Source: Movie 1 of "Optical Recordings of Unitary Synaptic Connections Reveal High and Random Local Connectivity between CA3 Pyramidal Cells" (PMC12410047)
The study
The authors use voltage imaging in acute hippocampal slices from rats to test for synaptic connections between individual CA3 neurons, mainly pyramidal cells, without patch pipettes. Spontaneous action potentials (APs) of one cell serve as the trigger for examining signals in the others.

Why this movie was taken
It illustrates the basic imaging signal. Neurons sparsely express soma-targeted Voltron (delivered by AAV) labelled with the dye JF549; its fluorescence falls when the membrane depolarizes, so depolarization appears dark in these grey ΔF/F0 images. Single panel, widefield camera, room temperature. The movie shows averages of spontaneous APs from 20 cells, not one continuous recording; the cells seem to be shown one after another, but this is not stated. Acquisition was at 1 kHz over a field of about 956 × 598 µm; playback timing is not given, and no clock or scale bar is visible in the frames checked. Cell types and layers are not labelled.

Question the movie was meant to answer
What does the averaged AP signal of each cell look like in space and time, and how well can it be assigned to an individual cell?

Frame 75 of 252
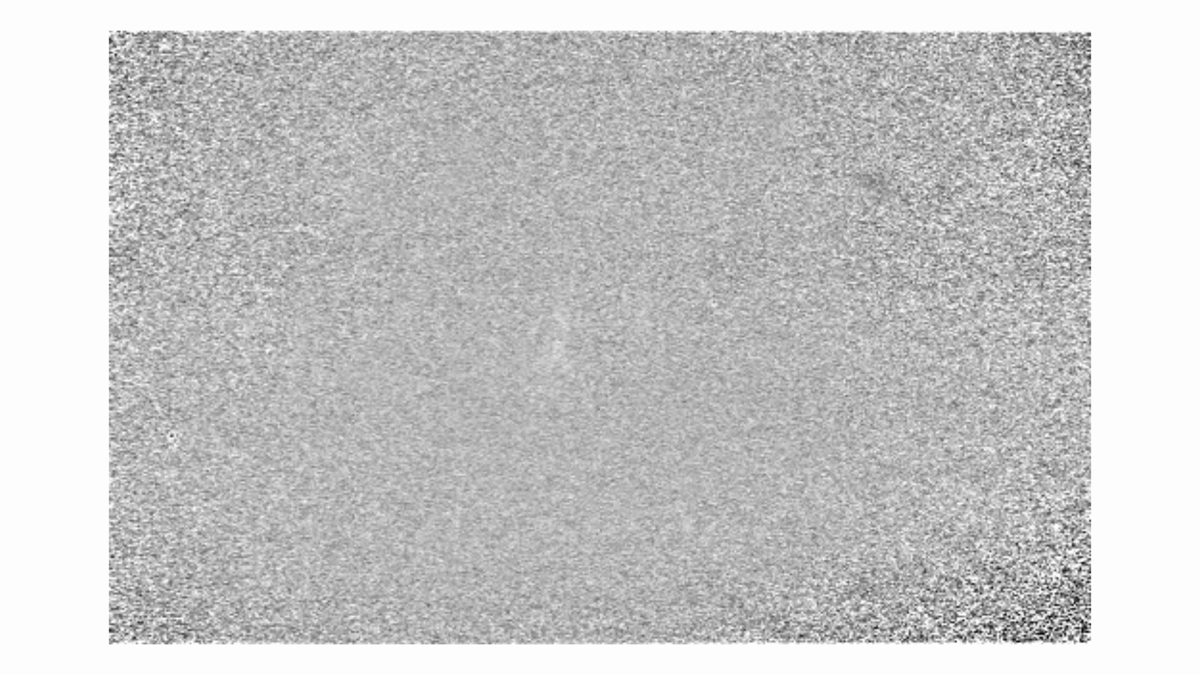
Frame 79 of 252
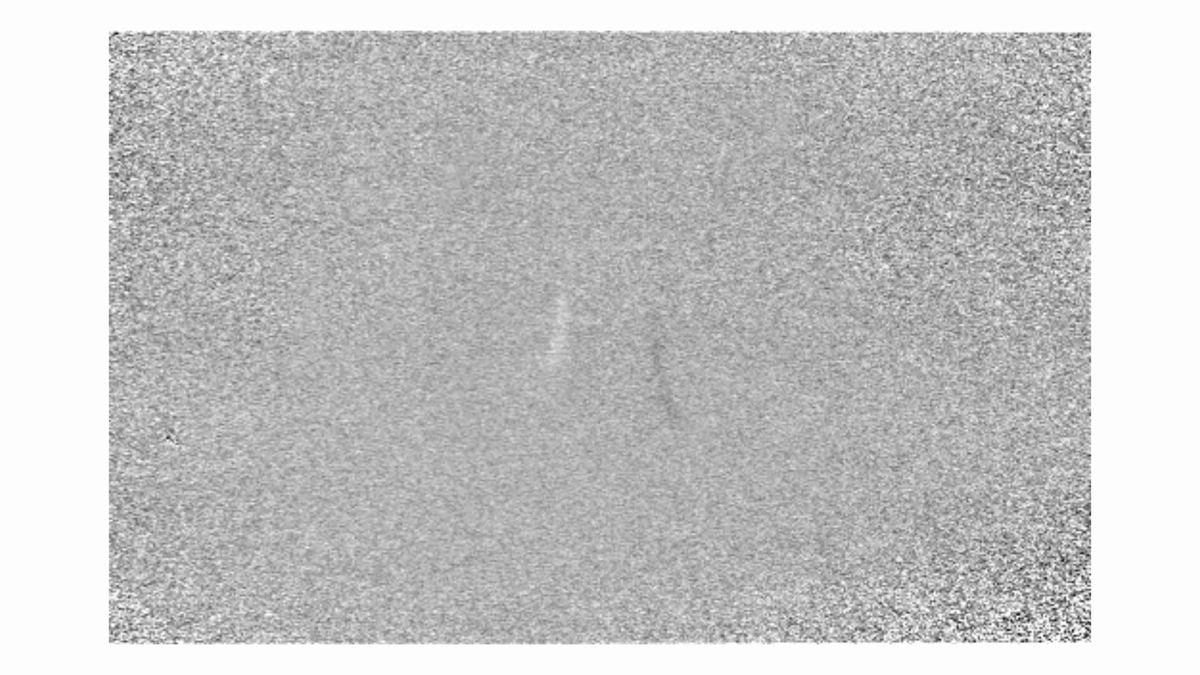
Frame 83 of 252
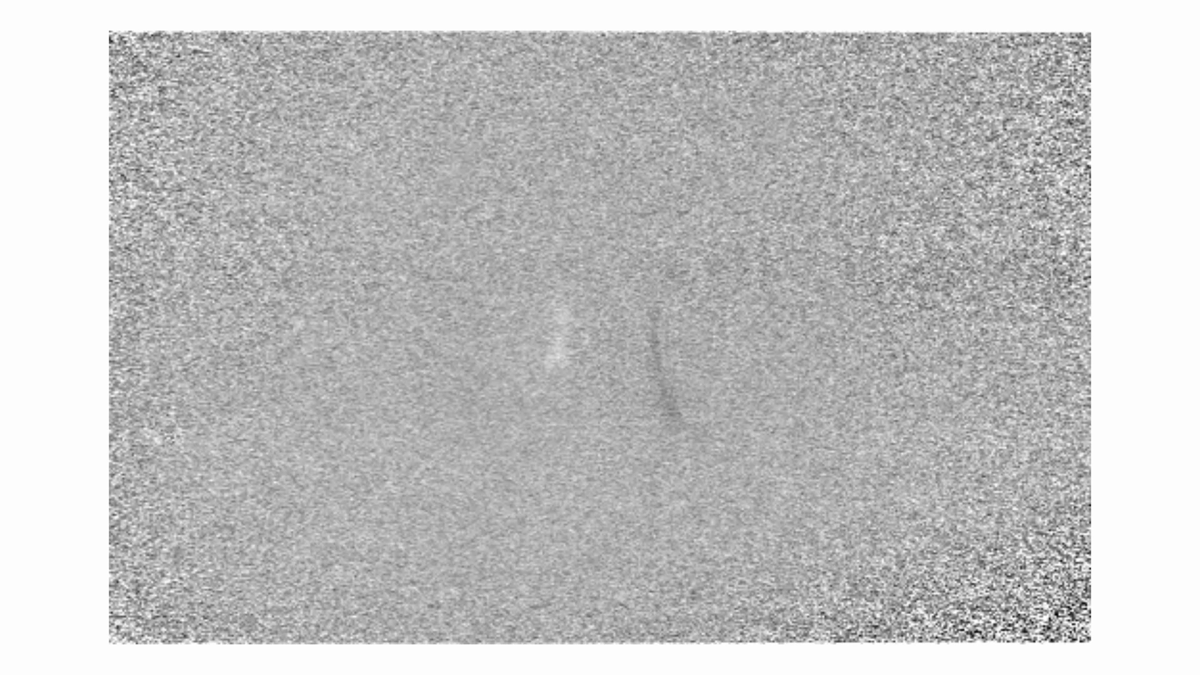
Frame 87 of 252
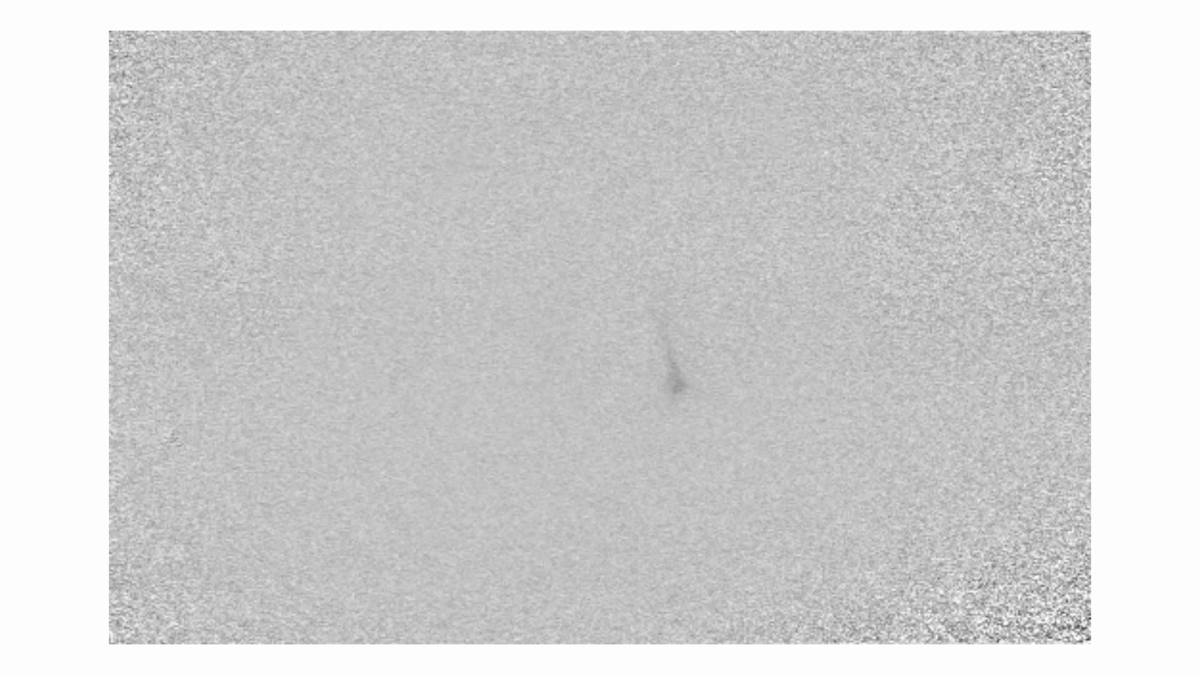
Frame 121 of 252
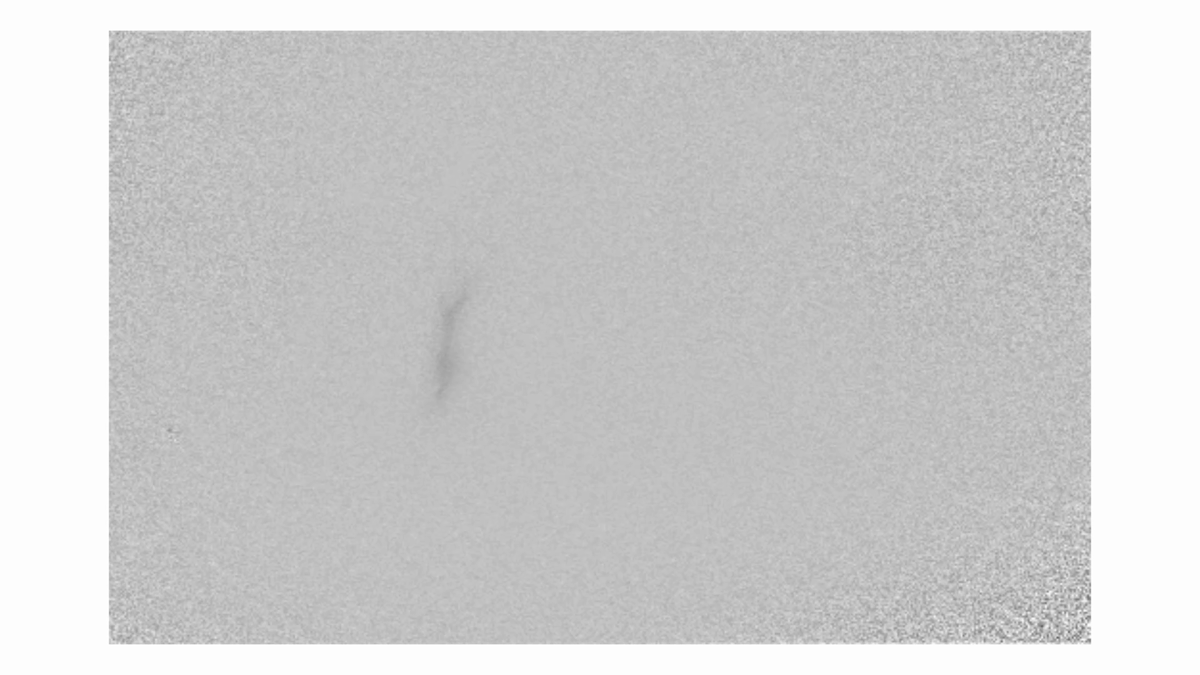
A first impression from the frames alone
One site follows or accompanies the spikes of three neurons and may belong to the spindle-shaped neuron. Seen: a weak depolarization recurs at the same place in three averages, mainly one image after the spike in two (about 71-74 and 209-212) and with the spike in one (about 167-170). On the contact sheets the site overlaps or adjoins the basal end of the spindle-shaped neuron at frame 121, a link the notes did not make. Known: CA3 pyramidal cells recruit interneuron spikes within 1-3 ms (PMC3884140). Inference: it could be a shared target of several pyramidal cells, or a correlated cell whose few coincident spikes survive small averages. If it is the spindle neuron, its own spike average can be tested in the reverse direction.

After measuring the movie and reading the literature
An unlisted cell appears in three spike averages
In 3 of 20 averaged spike pictures of hippocampal neurons, the same small patch also signals; it is not the neighbour first suspected and is probably another labelled cell active near the same moments, but the movie cannot show whether those neurons drove it.

The tests that would settle cause, single-trial lags, jittered triggers and receptor block, cannot be run on this movie. What follows concerns what the site is, and what it is not.

CA3 pyramidal cells can fire interneurons within 1-3 ms (PMC3884140), so a site that signals with the spikes of several neurons might be their shared target. The first reader saw such a site under three triggers and proposed that it is the spindle-shaped neuron.

The site is there in 3 of 20 averages, each event resting mainly on one repeated image. Position, angle and size agree. With the outline drawn from a different average, it is present for cells 6, 14 and 17 at z -5.4 to -5.9, -4.6 to -4.7 and -7.5 to -7.7, and in none of 45 images from 15 other averages; cells 4 and 10 cover the spot and cannot be judged. Cell 14 is the weak case: a blind search missed it, and by a cruder measure it equals the noise extreme.

It is not the spindle neuron. That cell's core is darker than the patch when it fires, yet silent in all three patch images, and its image explains none of their pattern. The simplest source is another labelled cell beneath, outside the 20. Such cells exist: the published projection holds a lower neuron for which no average is found in the movie.

How it is linked to the triggers is open. It comes one image late in 2 of 3 and with the spike in 1 of 3, and for cell 17 a weak signal is already present in the spike image. A simultaneous signal cannot be driven by its trigger; the authors exclude such events and state ±2 ms jitter. Size beside the paper's EPSPs suggests spikes, but the patch cell's own spike is unknown.

Chance is not excluded. Cells 6 and 14 are small averages by their noise, and cell 1 also turns up in other averages, sometimes before the spike or inverted. Against chance, cell 17's average would be too large if the paper's ten-spike minimum applies; even then direction is unknown.

I conclude that the recurrence is real, strongly in 2 and weakly in 1 of 20 averages, and the ownership claim is wrong. An unlisted coincident cell is the best reading (about 60%); a shared driven target is possible (about 20%; 12% for the full form). The paper treats such contamination in general and was not found to mention this site, so it is an ordinary example of a known confound until the raw spike times are examined.

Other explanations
1. Shared target fired by the triggers: about 20%; possible for 2 of 3 (cells 6, 17), not for cell 14 (zero lag). For: late image in two; pyramidal-to-interneuron spikes follow in 1-3 ms (PMC3884140). Against: weak signal already in cell 17's spike image; ±2 ms jitter stated by the paper; nothing identifies an interneuron.
2. Chance alone (half of the main reading): noise puts cells 14, 6 and 17 at about 2, 4 and 10 times the spike count of the noisiest cell. Cell 1 appears in other cells' averages, dark for cells 4 and 16 (before the spike for 4) and bright for 7 and 19, so third-cell activity does survive averaging. Against: with 10 or more spikes in the noisiest average, cell 17 would have about 96, and coincidences in 10% of trials at 4 Hz and a 3 ms window have P = 2.7e-7; that 10% is assumed.
3. Cell 10 itself: below 5%; core silent in 3 of 3. A basal compartment alone is not strictly excluded.
4. Neurite or cross-talk of the triggers: about 5% for all three, since they lie on different sides at 70-102 µm against the paper's typical 50 µm. It could explain cell 14 alone.
5. Noise or compression: below 5% for cells 6 and 17, about 10% for cell 14.
6. Subthreshold EPSP: about 5-10%.

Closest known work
Nearest, opened: PMC12410047 (the source). Same: postsynaptic firing after a pyramidal spike, AP contamination of averages, shared excitation and convergent motifs. Differs: no mention found of this site or these three triggers. What is left as new is only this one example, plus the finding that the patch is not cell 10.
PMC3884140 (opened, passages): review; spike latency 1-3 ms pyramidal to interneuron, 10-15 ms pyramidal to pyramidal. Differs: paired electrical recordings with known direction.
PMC12356639 (search abstract only, not opened): thorny/athorny CA3 connectivity in mice; not spike coincidence.
PMC4697475 (search abstract only, not opened): direct connection versus common drive in millisecond synchrony; extracellular data.

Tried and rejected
Assigning the patch to cell 10: rejected by core signal, correlation and regression. Counting repeated frames as independent: rejected. Reverse test in cell 10's average: dropped, since the patch is not cell 10. The 20 x 20 ROI matrix gave many |z|>5 entries from overlapping footprints and ring effects, and the cell 18 ROI fell on a speck, so it is no connectivity map. Blind search missed cell 14. A search for the lower neuron of the published projection (433,533) found nothing above noise in 60 images (lowest z -4.4); the same measure gives z -14 to -29 on four trigger cells. So at least one active cell of this field lacks an average, but a signal as weak as cell 14's patch (-4.2) would be missed.

